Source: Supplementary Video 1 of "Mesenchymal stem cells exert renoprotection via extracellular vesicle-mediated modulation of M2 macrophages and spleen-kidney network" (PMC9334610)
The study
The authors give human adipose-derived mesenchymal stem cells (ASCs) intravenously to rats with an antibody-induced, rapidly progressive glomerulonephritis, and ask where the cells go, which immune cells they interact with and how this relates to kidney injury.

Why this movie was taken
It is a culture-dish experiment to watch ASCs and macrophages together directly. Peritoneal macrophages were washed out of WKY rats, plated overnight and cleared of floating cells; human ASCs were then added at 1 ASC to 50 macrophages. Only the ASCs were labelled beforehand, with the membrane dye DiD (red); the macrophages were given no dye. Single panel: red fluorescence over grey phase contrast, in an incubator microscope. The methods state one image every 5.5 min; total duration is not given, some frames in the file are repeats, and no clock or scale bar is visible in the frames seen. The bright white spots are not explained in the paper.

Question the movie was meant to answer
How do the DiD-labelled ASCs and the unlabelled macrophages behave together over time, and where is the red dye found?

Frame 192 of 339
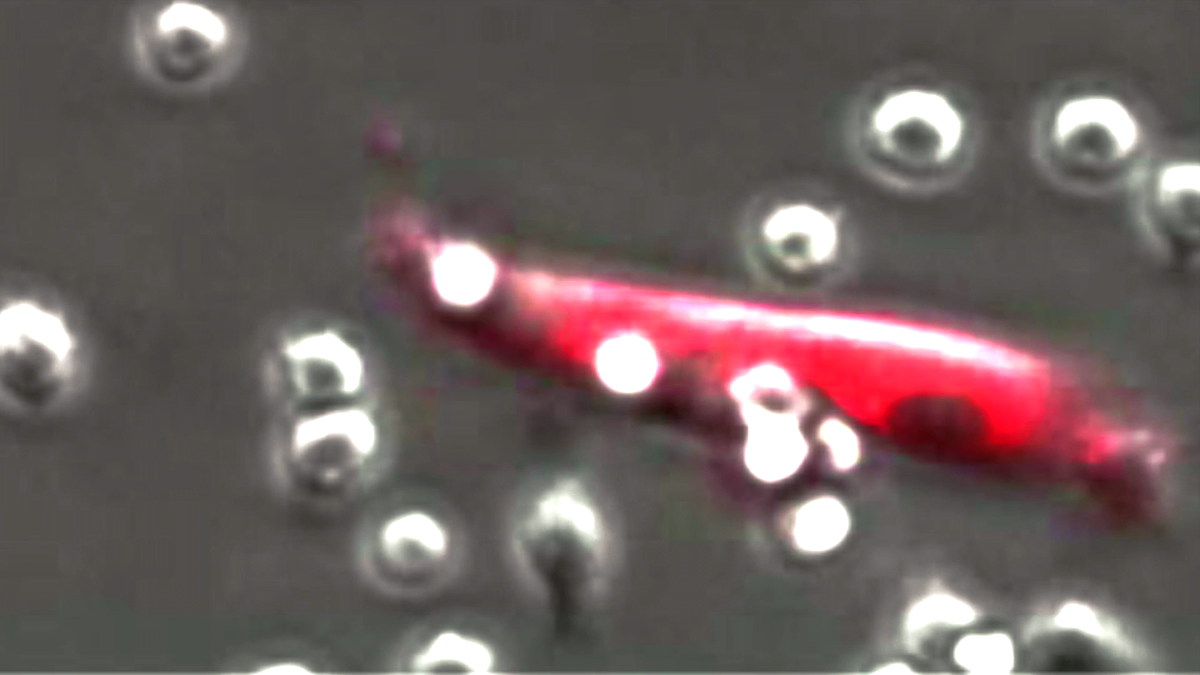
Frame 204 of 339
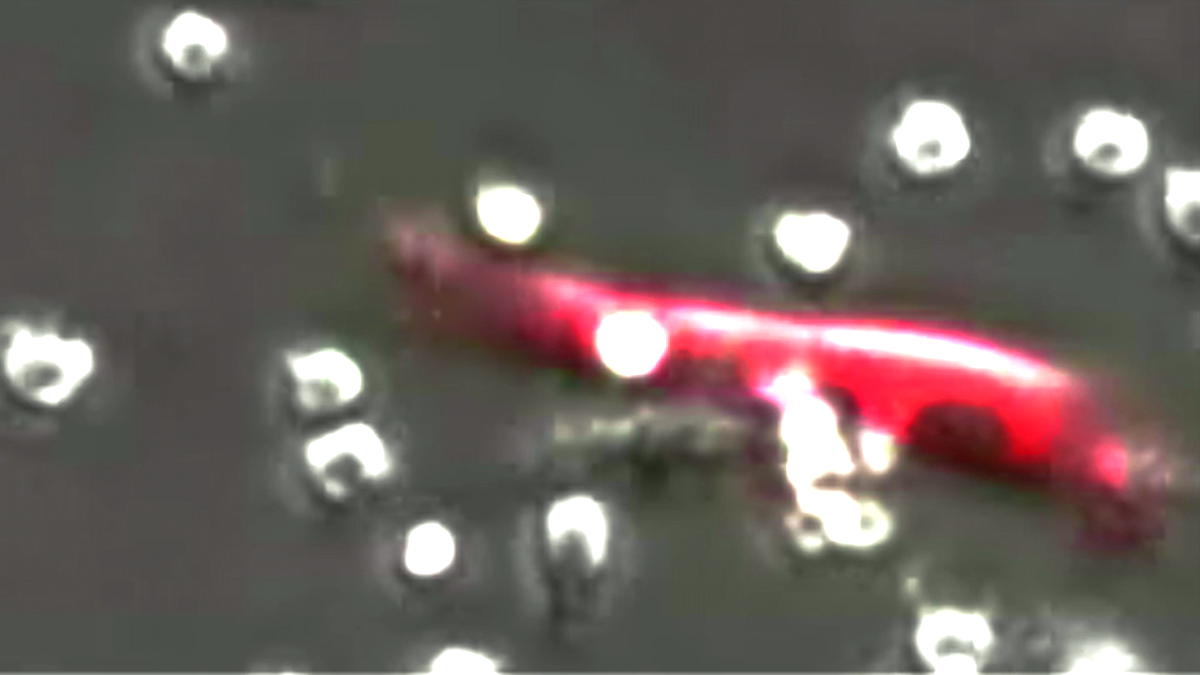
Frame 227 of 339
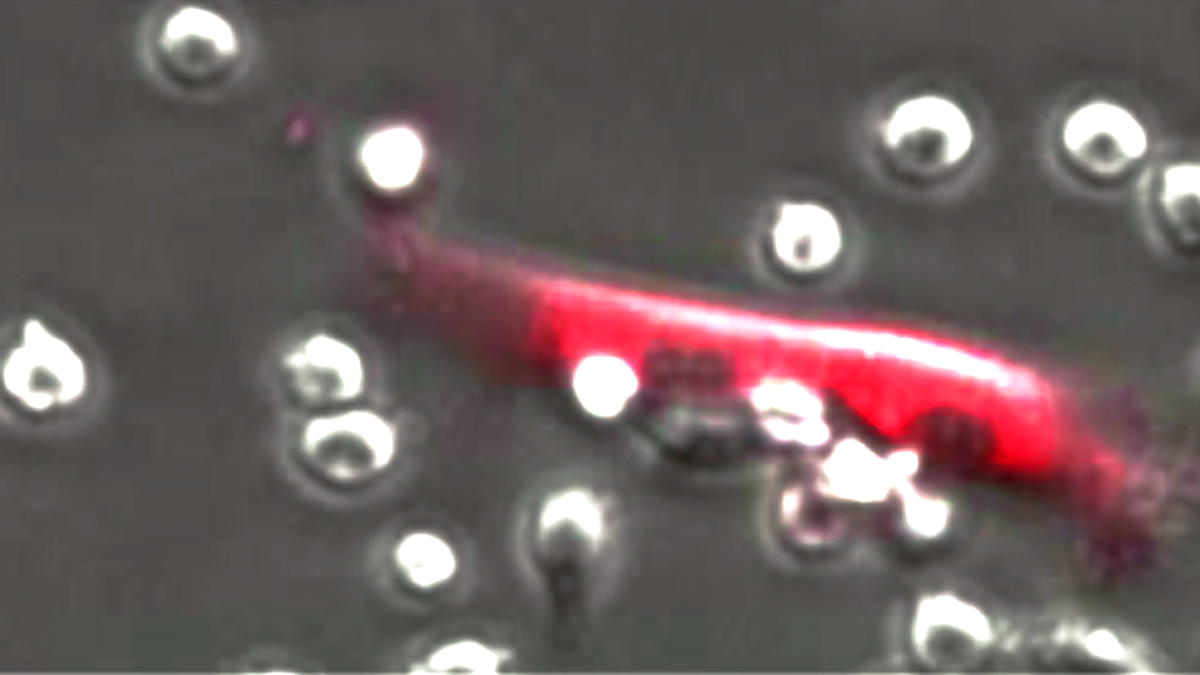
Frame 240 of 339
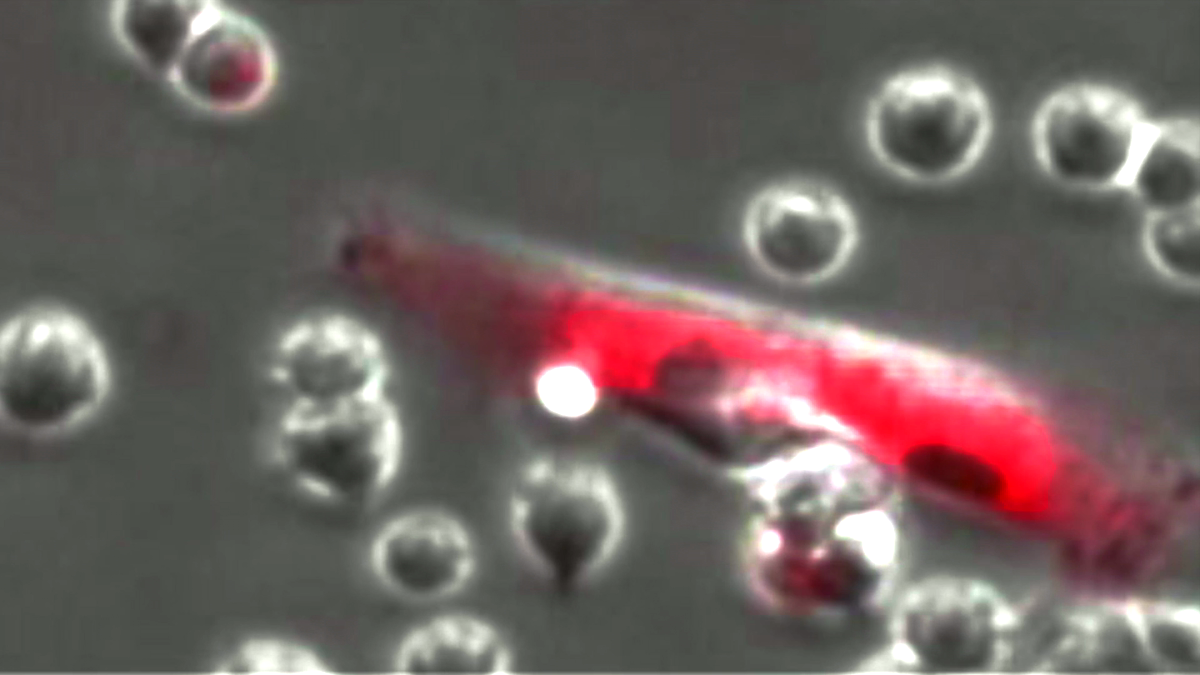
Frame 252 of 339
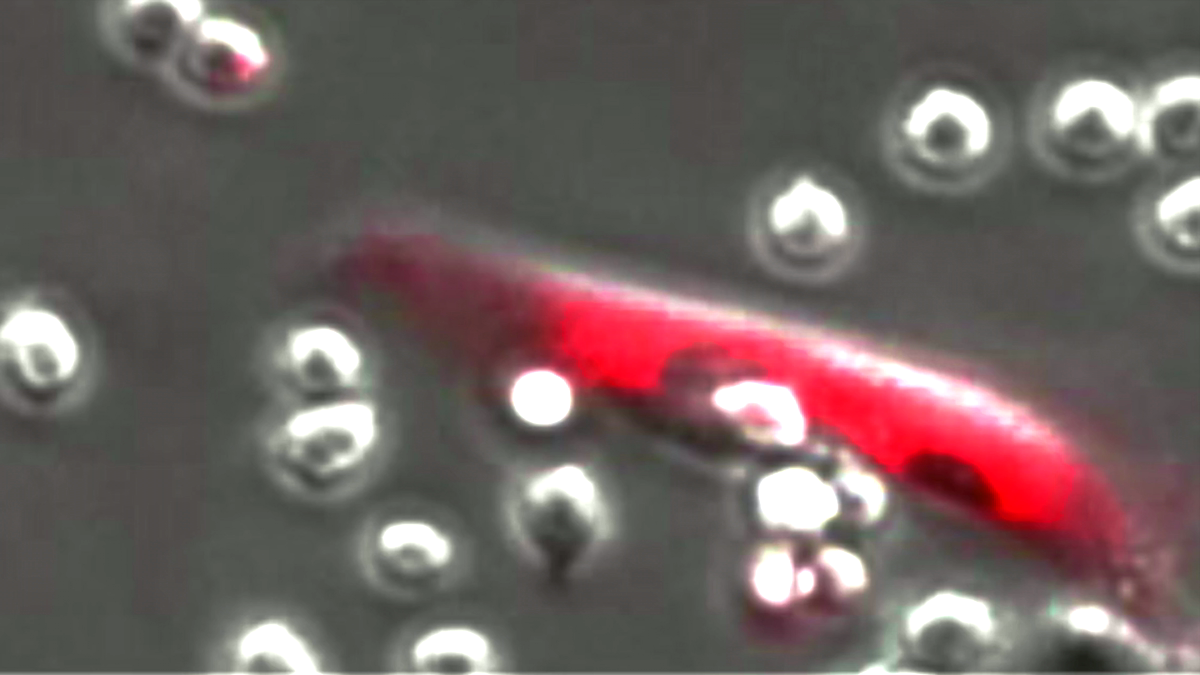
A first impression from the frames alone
Possible hand-off at the tip: a loosely attached body leaves and a DiD-positive macrophage-like cell appears in the same step. Seen: at frames 222-227 one refractile body sits on the very tip, with the DiD particle just beyond it. At frame 232 that body and the particle are both gone, and a macrophage-sized cell with DiD in much of its outline lies against a macrophage that had been alone. It is clear of the ASC, so overlap cannot explain the dye. Inference: the body was probably a loosely attached macrophage that took tip membrane, perhaps with the particle, then detached and settled. Established: macrophages can take bites of living cells, and ASCs also shed vesicles. The unusual point is that the one clear labelling event follows contact at a fine actin-rich tip, not at the crowded flank.

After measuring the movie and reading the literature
Dyed macrophage appears as tip cell leaves
In the one step where the paper says a macrophage captures a vesicle, a round cell on the stem cell's tip also vanishes, and the dyed macrophage that appears holds about three to six times the vesicle's dye, so the tip cell may have carried the dye away, though no image shows the move.

This rests on one event in one movie, and its central link, that the cell on the tip is the dyed cell seen next, cannot be tested: nothing was imaged between the two steps and macrophages carry no marker.

What is seen is clear. A human fat-derived stem cell with a red membrane dye lies among undyed rat macrophages. In step 216 a bright round body sits on its tip and a loose red particle drifts beyond. In step 228, nominally 5.5 minutes later, both are gone and a red round cell touches a macrophage that had been alone. It lies clear of the stem cell and stays red in all later steps, while undyed macrophages remain near background. The first reader's frames 222 to 240 are this single change.

The authors show this event in Fig. 7f as release and capture of a vesicle. Two measurements weaken that reading. The particle had been loose in all 14 steps from 60 to 216, so these images do not show its release. And the new cell holds about three to six times the particle's dye, depending on threshold and reference, while the stem cell's own signal changed little.

The tip body is the leading alternative, at about even odds. Its far side had a red rim before it left, and the printed figure shows the same haze. A scan of every bright body made this much weaker: 94 of 127 near the stem cell pass the same cut-off, against 2 of 32 farther away. At comparable distance 2 of 18 pass, but this body touches dim tip membrane, so glow cannot be dismissed. Also against it, the final move is the longest on its path, the particle was nearer to the new cell, and cells do enter at the frame edges, so a dyed newcomer is possible.

The first reader's special point fails: of two dyed cells seen outside the stem cell, one is at the crowded flank. Biting as the cause, and any role of actin or the tip, are untested. The dye later gathers into a spot while its total stays roughly steady, which would fit packaging or capping; that too is inference.

Macrophages nibbling living stem cells were filmed before (PMC4598952), though another coculture saw no engulfment (PMC4982045). The event is published and contact uptake is a known process. What is left is a modest caution: the paper's filmed example does not separate vesicle capture from dye carried off by a cell that had touched the stem cell.

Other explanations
1. The paper's reading, capture of the particle as an EV: about 20% as main dye source. For: the particle vanishes in the same step, 90 px from the new cell, nearer than the tip body at 182 px. Against: it holds a sixth to a third of the cell's dye, and the tip body vanishes too. A minor contribution is quite possible.
2. A cell already dyed entered from outside the crop: about 20%. For: top edge about 120 px and left edge about 210 px away, similar to 182 px; cells do enter at edges. Against: the tip body is then unaccounted for, unless it detached and floated off.
3. The body was an ASC bleb or apoptotic body: about 8%. For: refractile, possible red rim, nucleus hidden by saturation. Against: bright core as large as in undyed macrophages that step (57 px against 43-65).
4. Overlap or codec artefact: under 3% for the labelled cell (clear of the ASC, red in every later step); about 40% for the faint tip-body rim.
5. Free dye through the medium: unlikely, other macrophages stay at background.

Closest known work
Nearest: PMC4598952 (opened). Live imaging of human MSCs with human or mouse macrophages, which 'nibble the plasma membrane of MSCs' at blebs and strip vesicles. Same: living MSC, contact uptake, cross-species. Differs: reporters and inhibitors used; the passages read do not describe a macrophage leaving from a tip. Left as new: only the doubt about this paper's filmed example.
PMC9334610 (source, opened): same event, read as EV capture.
PMC4669775 (opened): macrophages bite living human adipocytes made from adipose precursors.
PMC4982045 (opened): MSC to macrophage transfer by nanotubes; saw no phagocytosis or fusion, so it speaks against generalising.
PMC6763726 (opened): monocytes phagocytose complement-coated MSC; warns that PKH26 may transfer between cells.
PMC3022012 (abstract only): macrophages take membrane from antibody-coated B cells with uropods.
PMC5699187 (abstract only): lipophilic dye confounders.

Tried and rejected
Tip-body rim as proof of prior labelling: downgraded after scanning all bodies (94 of 127 near, 2 of 32 far). A single 'five times' dye ratio: replaced by 2.8-5.8 after varying threshold and reference. Brightness or focus change as source of the red cell: rejected. Slow change over 222-240: rejected, one update at 228. Particle released in this window: rejected. Tip-only labelling: rejected. Phase correlation for time gaps: unreliable, not used. Video 2 as replicate: unsuitable. Not run: a count of edge entries per step.

